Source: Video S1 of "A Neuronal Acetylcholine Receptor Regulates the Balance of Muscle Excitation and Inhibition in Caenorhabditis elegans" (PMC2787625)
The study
The authors examine acr-2, which encodes a non-alpha subunit of an ionotropic acetylcholine receptor, using mutants, drugs, muscle recordings and expression in Xenopus oocytes, and ask what the receptor is made of and what it does in the motor circuit.

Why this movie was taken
It is part of the basic behavioural description of the allele acr-2(n2420), which changes valine 309 to methionine in the second transmembrane domain. One greyscale view, with no fluorescent marker, panels, printed clock or scale bar. The paper's behavioural videos used young adults on freshly seeded NGM agar plates, filmed for 90 s at 5 frames per second. The file (2700 frames) fits this, with each picture repeated about six times, but the caption does not state timing, age or drug treatment. The view of the plate may shift during the movie. Scale unknown.

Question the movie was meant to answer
How does an acr-2(n2420) animal move and hold its body on a plate, and do its posture and body length change over time?

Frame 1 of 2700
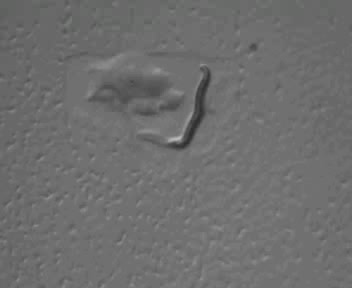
A C. elegans crawls on an agar plate, its body acting as a pressurised tube worked by antagonistic dorsal and ventral strips of muscle. In wild-type animals, cholinergic motor neurons in the ventral nerve cord contract muscle on one side while driving GABAergic neurons that relax the opposite side. Sensory feedback and local coupling pass the alternating bends along the body, producing a smooth sinusoidal wave. If both sides contract together, the worm shortens instead of bending, so body length on the plate gives a readout of the balance between excitation and inhibition.

The n2420 change lies in the second transmembrane segment, which lines the pore in this receptor family, so it could alter how much current the receptor passes. The movie asks what that does to posture and movement.

At this moment the worm is bent unevenly: a long, nearly straight stretch leads into one sharp bend, with a slight hook at the opposite tip. That is not the regular wave of a smoothly crawling animal, but a turn could produce it too. The faint arm beyond the bend is probably a mark in the agar that the body tip overlaps, so that end of the worm is hard to place. I cannot yet securely tell head from tail, and one frame shows neither movement nor shortening; this length is only a starting reference.

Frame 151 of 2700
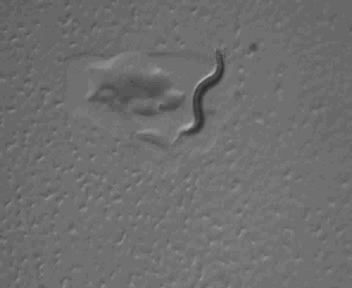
The motor circuit has switched from an almost straight posture to a travelling wave, so antagonistic dorsal and ventral contraction still works in this animal. The switch starts abruptly: within about 0.2 s, if the timing is right, the hooks at both ends open together, the body straightens and the lower end swings outward by roughly a tenth of a body length. The upper tip then bends one way and the other, and each new bend passes toward the lower end, leaving the worm in an S shape. A wave running backward from the leading tip is the forward pattern, so the upper end is very probably the head. Forward progress over about 5 s is only about a fifth of a body length.

Opening both hooks in one jerk could mean that muscles on both sides tightened at once along the body, or that both ends simply relaxed. Length along the body stays within about 3% through the jerk, and the tail overlaps a mark in the agar at first, so no shortening is shown. The stubby opening pose could equally reflect a change of direction.

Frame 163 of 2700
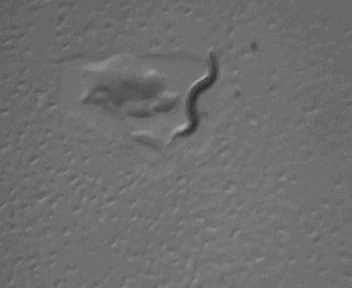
The motor circuit is holding its S-shaped posture, with no clear advance of the wave. If the timing is right, only about 0.4 s has passed, a small part of a normal crawling cycle on food, so this could be a brief pause or simply slow propagation. The alternating bends stay in place along the body, so opposite muscle strips still differ in tension from one segment to the next. Dorsal and ventral muscles are not contracting together strongly enough to straighten the worm.

The animal's sideways displacement is shared by the nearby agar marks, so the view shifted and the worm did not crawl. Its head-to-tail span looks minutely shorter, but the spacing of those marks changes about as much, so there is no evidence of body shortening. If the plate itself was moved, the jolt could stimulate mechanosensory neurons, which matters for reading any sudden response that follows.

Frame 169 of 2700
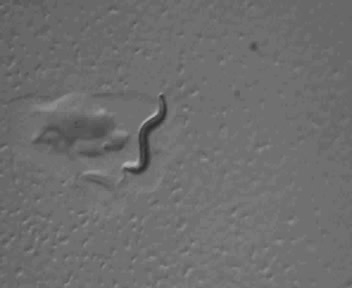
The tail muscles are contracting more strongly on one side. The bend nearest the tail has tightened, and the tail tip now points across the body axis instead of trailing away from it, while the bends nearer the head barely change. Along most of the body the S shape holds, so dorsal and ventral muscles still work in opposition. The local tightening could be the wave reaching the tail or the start of a backward movement. About 0.2 s, if the timing is right, is too short to tell which.

Measured against nearby agar features, the head has not advanced and may have drawn back slightly, close to the limit of detection. Nearly all the apparent displacement is again a shift of view, so the possible mechanical jolt remains a concern.

The thin trace beyond the tail stays in the agar, so at least part of the apparent tail tip in the previous frame was probably a groove. Its separation from the tail is therefore not proof of shortening.

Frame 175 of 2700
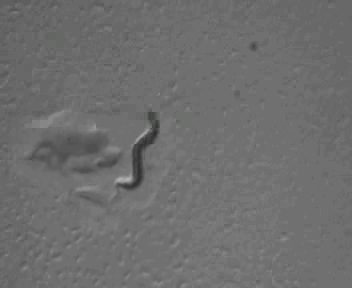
The motor circuit is holding the posture it had about 0.2 s earlier, if the timing is right. The S shape and tight tail bend persist, and the tail tip stays beside the same agar groove. Muscles on opposite sides therefore still differ in tension along the body, and the tail contraction has neither relaxed nor visibly travelled on. This gives no support yet to either forward propagation or a reversal.

The worm's large displacement is shared by the agar marks, while two dark specks, probably on the optics, stay fixed. The plate has thus moved relative to the optics, most likely because it was repositioned. No reversal or whole-body contraction is visible yet, although a mechanosensory response may need longer to develop.

The body span is a few percent shorter, but agar features alongside it have drawn together by a similar amount, so this is not evidence of dorsal and ventral muscles contracting together. Compression blurs the head, so small head movements cannot be judged.

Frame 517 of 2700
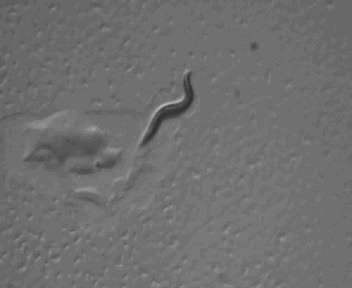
The forward motor circuit is now propelling the worm: over about 11 s, if the timing is right, head and tail both advance roughly half a body length past fixed agar features, leaving a faint groove behind. The head bends deeply to one side, swings back and hooks again, while the bends it lays down pass toward the tail. This confirms which end is the head and makes the earlier tail tightening more likely a forward wave reaching the tail than the start of a reversal.

In wild-type worms, B-type cholinergic motor neurons drive this movement, each segment bending after the one ahead through stretch feedback. That relay evidently still works here. Bends are deep near the head and shallower behind, leaving the rear nearly straight at the end. The advance is not perfectly smooth: midway, within about 0.2 s, the head's hook springs open while the rear bows, both ends changing posture at once.

That jerk brings no clear shortening, and length along the body shows no lasting change, so no sustained co-contraction is evident, although a brief one could be missed because the tail merges with its groove. Progress seems slow, but food also slows wild-type worms and there is no control here.

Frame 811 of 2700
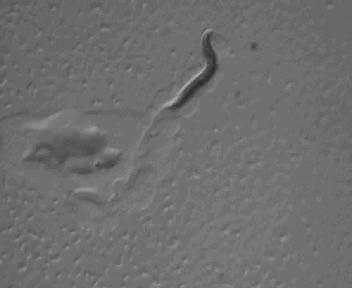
The forward circuit keeps the worm crawling in one direction, head and tail each advancing about half a body length in roughly 10 s, if the timing is right, but brief contractions of the whole body probably interrupt it. About 3 s into the interval the head's hook springs open and the nearly straight rear bows and is drawn forward, mostly within 0.2 s. Length along the body falls by about 8% and the trunk thickens by 2–3%, and both recover within about 1 s. Bending alone should not shorten the midline, so dorsal and ventral muscles very probably tightened together, on top of a one-sided bend in the rear. A gentler dip of about 7% in the last 2 s looks similar, but the faint tail makes it less certain. The plate is still both times and no reversal appears, so neither the earlier jolt nor a new one explains them.

The head muscles stay strongly rhythmic, and their bends weaken as they pass rearward. The body cuts across the inside of the curved marks left by its earlier bends, ending with a nearly straight rear half. Wild-type bends also usually shrink toward the tail. Stronger fading could mean that ventral cord motor neurons relay bends weakly, or that tension on both sides stiffens the rear, which would fit overactive cholinergic drive; the movie cannot separate these.

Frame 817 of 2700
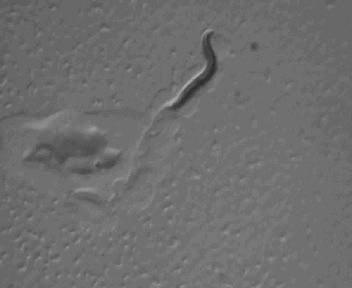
The motor circuit is holding its posture, with no detectable advance of the wave. The head stays hooked to one side, the bend behind it keeps its depth and the rear remains nearly straight. About 0.2 s has passed, if the timing is right, and at the pace of the last two intervals the worm would move only about 1% of its body length. The stillness therefore fits continued slow crawling as well as a brief pause.

Head and tail both keep their places against the agar marks, which have not shifted this time, so the muscles have not produced a sudden shortening. A strong, fast contraction of dorsal and ventral muscles together should draw the two ends closer. The straight rear could still carry raised, balanced tension on both sides, because steady tension need not change posture over so short a time.

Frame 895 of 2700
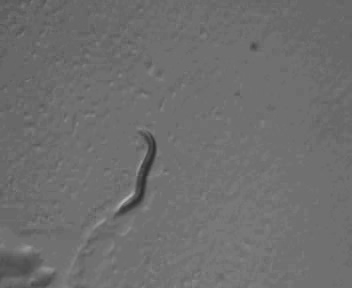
The motor circuit briefly deepens its bends, then resumes forward crawling. In about 0.4 s, if the timing is right, the head curls and the nearly straight rear bows, drawing the tail forward by roughly a tenth of a body length past the agar marks. The body then unwinds over about 2 s as the head stretches ahead, ending with a hook to the opposite side. The mid-body bend stays roughly in place on the agar while the worm slides through it, so the bend moves toward the tail as in a forward wave.

The early pull shortens the head-to-tail span, but length along the body is unchanged within error, so opposing bends explain it without dorsal and ventral co-contraction. A burst of excess cholinergic drive is possible; so is a response to the plate, which shifted in the same interval. The rear's deep bend weakens my earlier suggestions of persistent stiffness or weak relay there.

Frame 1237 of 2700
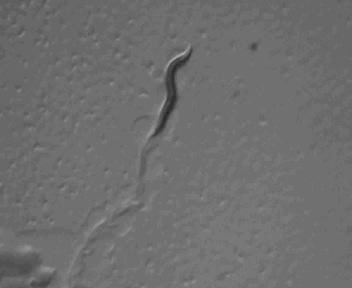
The forward circuit speeds up: head and tail each advance nearly a full body length past stationary agar marks in about 11 s, if the timing is right, roughly double the earlier pace. Arousal persisting after the plate shift might contribute, as might spontaneous variation.

The start is jerky. About 2.5 s in, within roughly 0.2 s, the rear swings sideways out of its groove and the head tip draws back. The head muscles then hook deeply for about 1 s while the tail advances little. At the deepest point of the hook the body measures roughly 3–6% shorter than before, and it lengthens clearly within the next second as the head swings out. A weak contraction of both sides may therefore accompany this one-sided bend, but a tight hook is hard to trace, so shortening is unproven.

Forward crawling then continues as the bend passes rearward. A crescent in the agar marks where that bend pressed; the bend then slips back from it by perhaps a fifth of a body length, so part of the wave's push is lost against the agar. Later head swings make shallower bends, leaving a straighter body. Basic wave generation and relay clearly work, now for a sustained run.

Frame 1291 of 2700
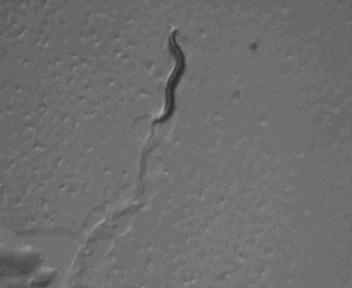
The forward circuit keeps the worm crawling at about its recent pace: in 1.8 s, if the timing is right, it advances roughly 15% of a body length. The tail moves mainly in the first 0.6 s, then nearly stops. The head swings to the opposite side during this time and stretches ahead only in the last 0.6 s or so. Each bend shifts toward the tail, and the rear, almost straight at the start, bends until the tail tip points sideways.

This is further evidence against a permanently stiff rear or a relay that fails there. The mid-body bend moves rearward against the agar as well as along the worm, suggesting that some thrust is again lost to slipping.

The head-to-tail span shrinks by about a tenth and then largely recovers, while length along the body stays the same within error. Alternating bends explain this without dorsal–ventral co-contraction, although the thin tail merges with its groove, so a slight shortening could be missed.

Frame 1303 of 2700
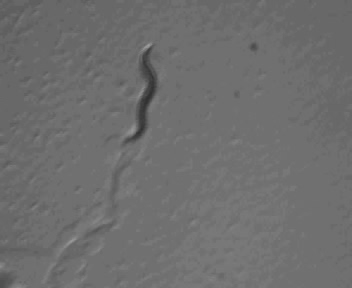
The head muscles contract further on one side, so the head tip swings sideways by roughly 5% of a body length relative to the agar, while the rest of the worm almost holds its posture. The two main body bends keep their places beside the same agar marks, so the wave has not visibly travelled and the worm has not clearly advanced. At about 0.4 s, if the timing is right, this could be the head starting its next bend during slow crawling or a brief pause, since head muscles have their own motor neurons and can bend partly independently of the body.

Nearly all the apparent displacement comes from another plate shift, which blurs the view and might itself have triggered the head swing through touch neurons. The tail tip seems to reach slightly farther back, but blur and the groove make a reversal unproven. The head-to-tail span has not shrunk, so this jolt has not yet produced a whole-body contraction.

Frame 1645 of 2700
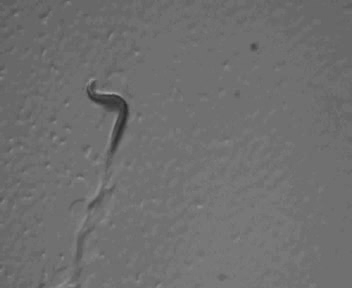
The forward circuit slows, and the worm turns sharply. In about 11 s, if the timing is right, mid-body and tail advance roughly half a body length past the agar marks, most of it in the first 5 s. The brief speed-up therefore has not lasted, and the latest plate shift triggered no visible sustained reversal.

About 2 s in, the whole posture changes within roughly 0.2 s: the head's bend opens, the rear straightens and the tail swings sideways out of its groove. So sudden a change at both ends suggests a burst of muscle activity along the body, but the tail merges with the groove just before, so shortening cannot be measured.

The head muscles then swing the head across and straighten the front. Just before the next bend, length along the body falls by about 5% and stays low for a second or more, a possible weak co-contraction. The head then hooks deeply to one side. When it stretches out again, it points almost at a right angle to the trailing body, and its tip flexes the other way. The deep bend passes back along the worm as the body follows, so this is steering by strong one-sided contraction during forward crawling, probably driven by head and neck motor neurons. The rear is nearly straight again, leaving a pose like the opening one, which makes a turn a more plausible origin for that posture.

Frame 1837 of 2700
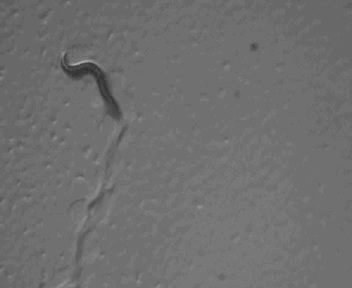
The motor circuit again shows probable contraction of dorsal and ventral muscles together. The head first flexes and stretches ahead while the tail barely moves, so the sharp turn unfolds. Then, within about 0.5 s if the timing is right, the rear pulls out of its groove by roughly a tenth of a body length while the head tip flexes but gains no ground. An ordinary pull would deepen the bends, but the body becomes straighter and measures roughly 10% shorter.

Excess cholinergic drive, or too little GABAergic relaxation, could produce this. The agar marks hold still, so a jolt is an unlikely trigger. A dark stretch of groove stays behind where the tail lay, and it could have been mistaken for tail beforehand, so the size is uncertain.

The antagonistic pattern soon returns: the head swings deeply across and back, and a new bend passes rearward as most of the length recovers over about 2 s. Any co-contraction is therefore brief and overlaid on forward crawling, which over the whole interval gains only about a third of a body length in 6 s.

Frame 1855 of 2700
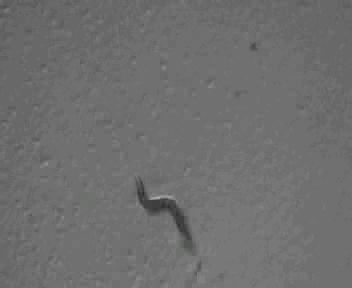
The head muscles release the hook and stretch the head forward while the rest of the body nearly holds its posture. In about 0.6 s, if the timing is right, the head tip moves roughly a tenth of a body length ahead of the groove behind the tail, whereas the tail leaves that groove by only a few percent. Most of the reach comes in the middle of the interval. The two body bends persist, so the forward wave has barely travelled and dorsal and ventral muscles still work in opposition.

The body measures a few percent longer. That could be the last recovery from the brief shortening before, but blur makes it uncertain.

The groove moves with the worm, so almost all its displacement is a plate shift, the largest so far. The head was already swinging before the shift, so the stretch is probably part of its crawling rhythm, though touch neurons may contribute. The jolt has produced no reversal or whole-body contraction yet.

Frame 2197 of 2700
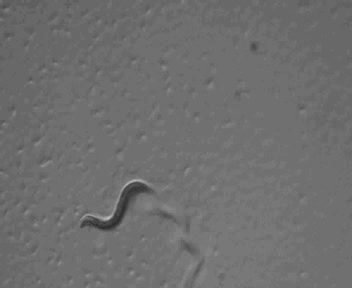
The forward circuit turns the worm by nearly a right angle while it crawls about 0.7 of a body length in 11 s, if the timing is right. The plate stays still and no reversal appears, so the last jolt caused no lasting escape backward.

The head muscles contract strongly on one side and hold that bend for about 2 s with little advance. The head then swings across as the tail is drawn quickly forward. The bend's crest keeps its place on the agar as the worm slides through it, until only the rear remains in it. The wave therefore grips well here, unlike the earlier slipping bends, and its relay reaches the tail.

Early on, the body flattens and measures about a tenth shorter as the tail advances. Brief dorsal–ventral co-contraction could do this, but blur at the start makes the comparison weak. Afterward, length stays within about 5% even as the bends deepen, so no sustained shortening accompanies this turn.

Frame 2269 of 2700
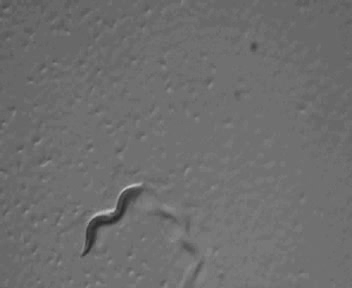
The dorsal and ventral muscles now very probably contract together, in one of the clearest such episodes so far. The head has just swung across in the normal rhythm. Within about 0.3 s, if the timing is right, that bend is undone, its tip snapping back sideways by more than a tenth of a body length while the tail is drawn off its curved path. One-sided contraction would deepen the bends, but the head and rear bends flatten, leaving a kink mid-body. Length along the body falls by roughly 6–10%, a little uncertain because of the thin tips, and the agar marks stay still, so no plate jolt is the trigger.

The worm stays short for about 1 s, the head already starting to bend again during this time, then lengthens over the next half second or so as the bends return on the same sides. The contraction therefore interrupts the crawling pattern without resetting it. Probably a burst of excess cholinergic motor drive briefly overwhelms GABAergic relaxation, which would fit a receptor passing more current, though movement alone cannot show this. It supports the earlier reading of brief co-contraction overlaid on forward crawling.

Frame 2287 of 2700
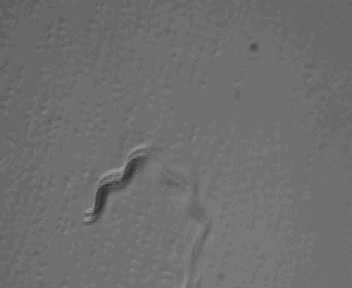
The head muscles begin the next bend while the rest of the body holds its S shape. Within about 0.6 s, if the timing is right, the head tip flexes sideways by roughly 5–7% of a body length relative to the agar. It turns to the opposite side from the bend just behind it, as expected if the alternating rhythm has carried on after the recent shortening. The two body bends and the tail keep their places against the grooves, so the wave has not visibly travelled and the worm has not crawled.

Nearly all the apparent displacement is another plate shift, whose motion smears the head tip, so the size of the flexion is approximate. The flexion seems to start as the plate moves, so touch neurons could contribute, but it also suits ordinary head swinging. Body length shows no clear change: this jolt has not yet triggered a co-contraction or reversal, and the preceding shortening came before it.

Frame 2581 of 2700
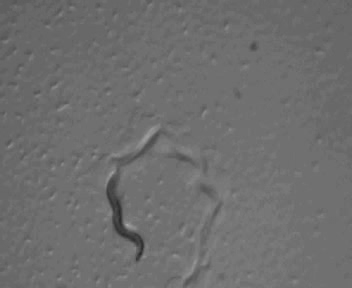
The forward circuit carries the worm on by about 0.6 of a body length in 10 s, if the timing is right. Its heading again curves toward the same side, so the groove now traces an open loop. Persistent dorsal or ventral bias in the head and neck muscles could cause this, as could chance, since wild-type tracks curve too. No reversal follows the plate jolt.

The S shape first flattens. The head then bends deeply toward the inside of the curve, and that crest holds its place on the agar while the worm slides through it, ending in the rear. The wave grips and its relay works.

Most of the advance comes in the first part. Later the head hooks sharply back, and then the whole posture snaps within about 0.2 s: the hook flips open, the rear bend straightens and the tail pulls free at the corner of its groove, while the worm gains little ground. The dark body measures roughly 7–10% shorter just afterwards and recovers at least partly within half a second. Flattened bends with a shorter body fit another brief dorsal–ventral co-contraction, on a still plate, but the tail lay partly in the groove beforehand, so the shortening is probable rather than proven.

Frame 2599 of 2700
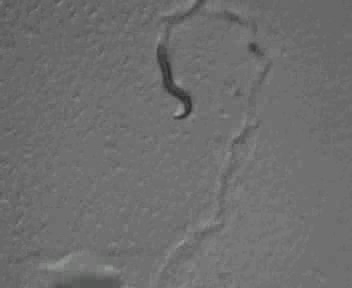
The head muscles contract more strongly on one side and curl the head into a tight hook, while the rest of the S shape nearly holds. In about 0.6 s, if the timing is right, the head tip swings by roughly a tenth of a body length relative to the grooves. The two bends behind it keep their places, so the wave has hardly travelled.

The hook points toward the outside of the looping track, so the head can still bend strongly to that side. Any steering bias suggested by the curve is therefore not a fixed inability to bend outward.

Nearly all the apparent displacement is another large plate shift. The flexion first shows as the plate moves, so touch input could contribute, but ordinary head swinging would look the same.

The rear looks slightly straighter, and the dark body ends a little farther from the groove corner. That could be mild shortening, but the thin tail tip may simply have faded, so co-contraction is unproven. No reversal is visible yet.

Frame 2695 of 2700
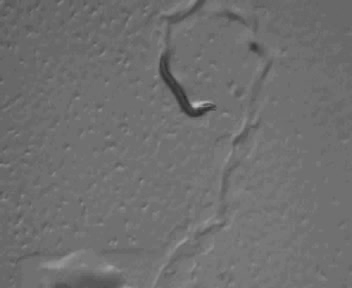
The forward circuit resumes crawling and steers the worm back toward the inside of its loop. Over about 3 s, if the timing is right, the head muscles release the outward hook and stretch the head ahead, then contract strongly on the opposite side. The full head swing confirms that the hook was part of the rhythm, and that any inward turning bias is not fixed. The crest of the new bend nearly holds its place on the agar as the tail advances by roughly a fifth of a body length. No reversal follows the jolt.

As the mid-body bends flatten, the worm may measure several percent shorter, but its curled head tip and thin tail make co-contraction unproven. The tail tip again reaches the groove corner early on, so its earlier withdrawal was probably faded contrast rather than shortening.

The final pose, nearly straight with one sharp bend, resembles the opening one, supporting a turn as that pose's origin. The movie thus shows working forward propulsion with brief probable shortenings, and no lasting loss of length.

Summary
In C. elegans, cholinergic motor neurons contract muscle on one side of the body while GABAergic neurons relax the other, so bends form near the head and pass toward the tail. Times assume the 90 s recording. Over the first 5 s this animal jerks from a nearly straight pose with one sharp bend into a travelling wave. It then crawls forward slowly at about half a body length per 10 s until 27 s, and deepens its bends around 27–30 s. It roughly doubles its pace from 30 to 41 s, and turns sharply by 55 s. From 61 s to the end the track curves into an open loop. Sudden jerks interrupt this crawling: within about 0.2 s, head and rear change posture together. Some come with probable shortening: about 8% near 20 s, about 10% near 59 s, 6–10% near 74 s and perhaps 7–10% near 83 s, each recovering at least partly within about 0.5–2 s. No sustained reversal or lasting paralysis appears, so dorsal–ventral opposition and the forward relay mostly work.

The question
The movie answers partly. This acr-2(n2420) animal moves forward by a slow, jerky sinusoidal wave, with bends often shallow toward the rear and occasional sharp turns (frames 517, 1291, 2197). Posture changes throughout, and resting length does not drift. Brief shortening, probably from dorsal and ventral muscles contracting together, is best seen at frames 606–621 and 2206–2241, then before frame 1837 and at frame 2506; other jerks (frames 16, 371, 976, 1371) show no provable shortening. Other work describes spontaneous convulsions, scored as visible shortening, in this mutant and attributes them to raised cholinergic excitation with reduced GABAergic inhibition (PMC3642046); movement alone cannot show that here. There is no wild-type control. In the paper's companion movie, an acr-2(n2420) animal given mecamylamine glides more smoothly, its largest step-to-step changes being a little over half as big, which fits jerks that depend on acetylcholine receptors, but that is one animal. Tails merging with grooves and blur limit the size and count of events.

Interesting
First, the 74 s shortening flattened the bends, which then returned on the same sides. The rhythm may therefore continue beneath the contraction, or the bends may never have been fully erased. I am moderately sure of the observation from one event. Calcium imaging of cholinergic neurons and opposing muscles in crawling animals would distinguish these.

Second, the events differ in form: at 20 s the rear bowed, at 59 s the rear pulled in while the head gained no ground, and at 74 s both ends flattened. Contractions may start in different body regions, or friction and the phase of the wave may shape them. In other acr-2(gf) animals, cutting the ventral nerve cord left separate front and rear convulsions, so several starting points are possible (PMC7930185). I have low confidence that the forms seen here reflect this. High-speed segment-by-segment length tracking, with local optogenetic silencing of B-type motor neurons, would test it.

Third, repeated plate shifts triggered no sustained reversal, and the clearest shortenings came while the plate was still. This suggests spontaneous contractions, but the jolts were uncontrolled, so sensitivity to touch remains uncertain. Calibrated taps on many animals, including touch-insensitive mec-4 double mutants and wild type, would test whether mechanical input changes event rate.

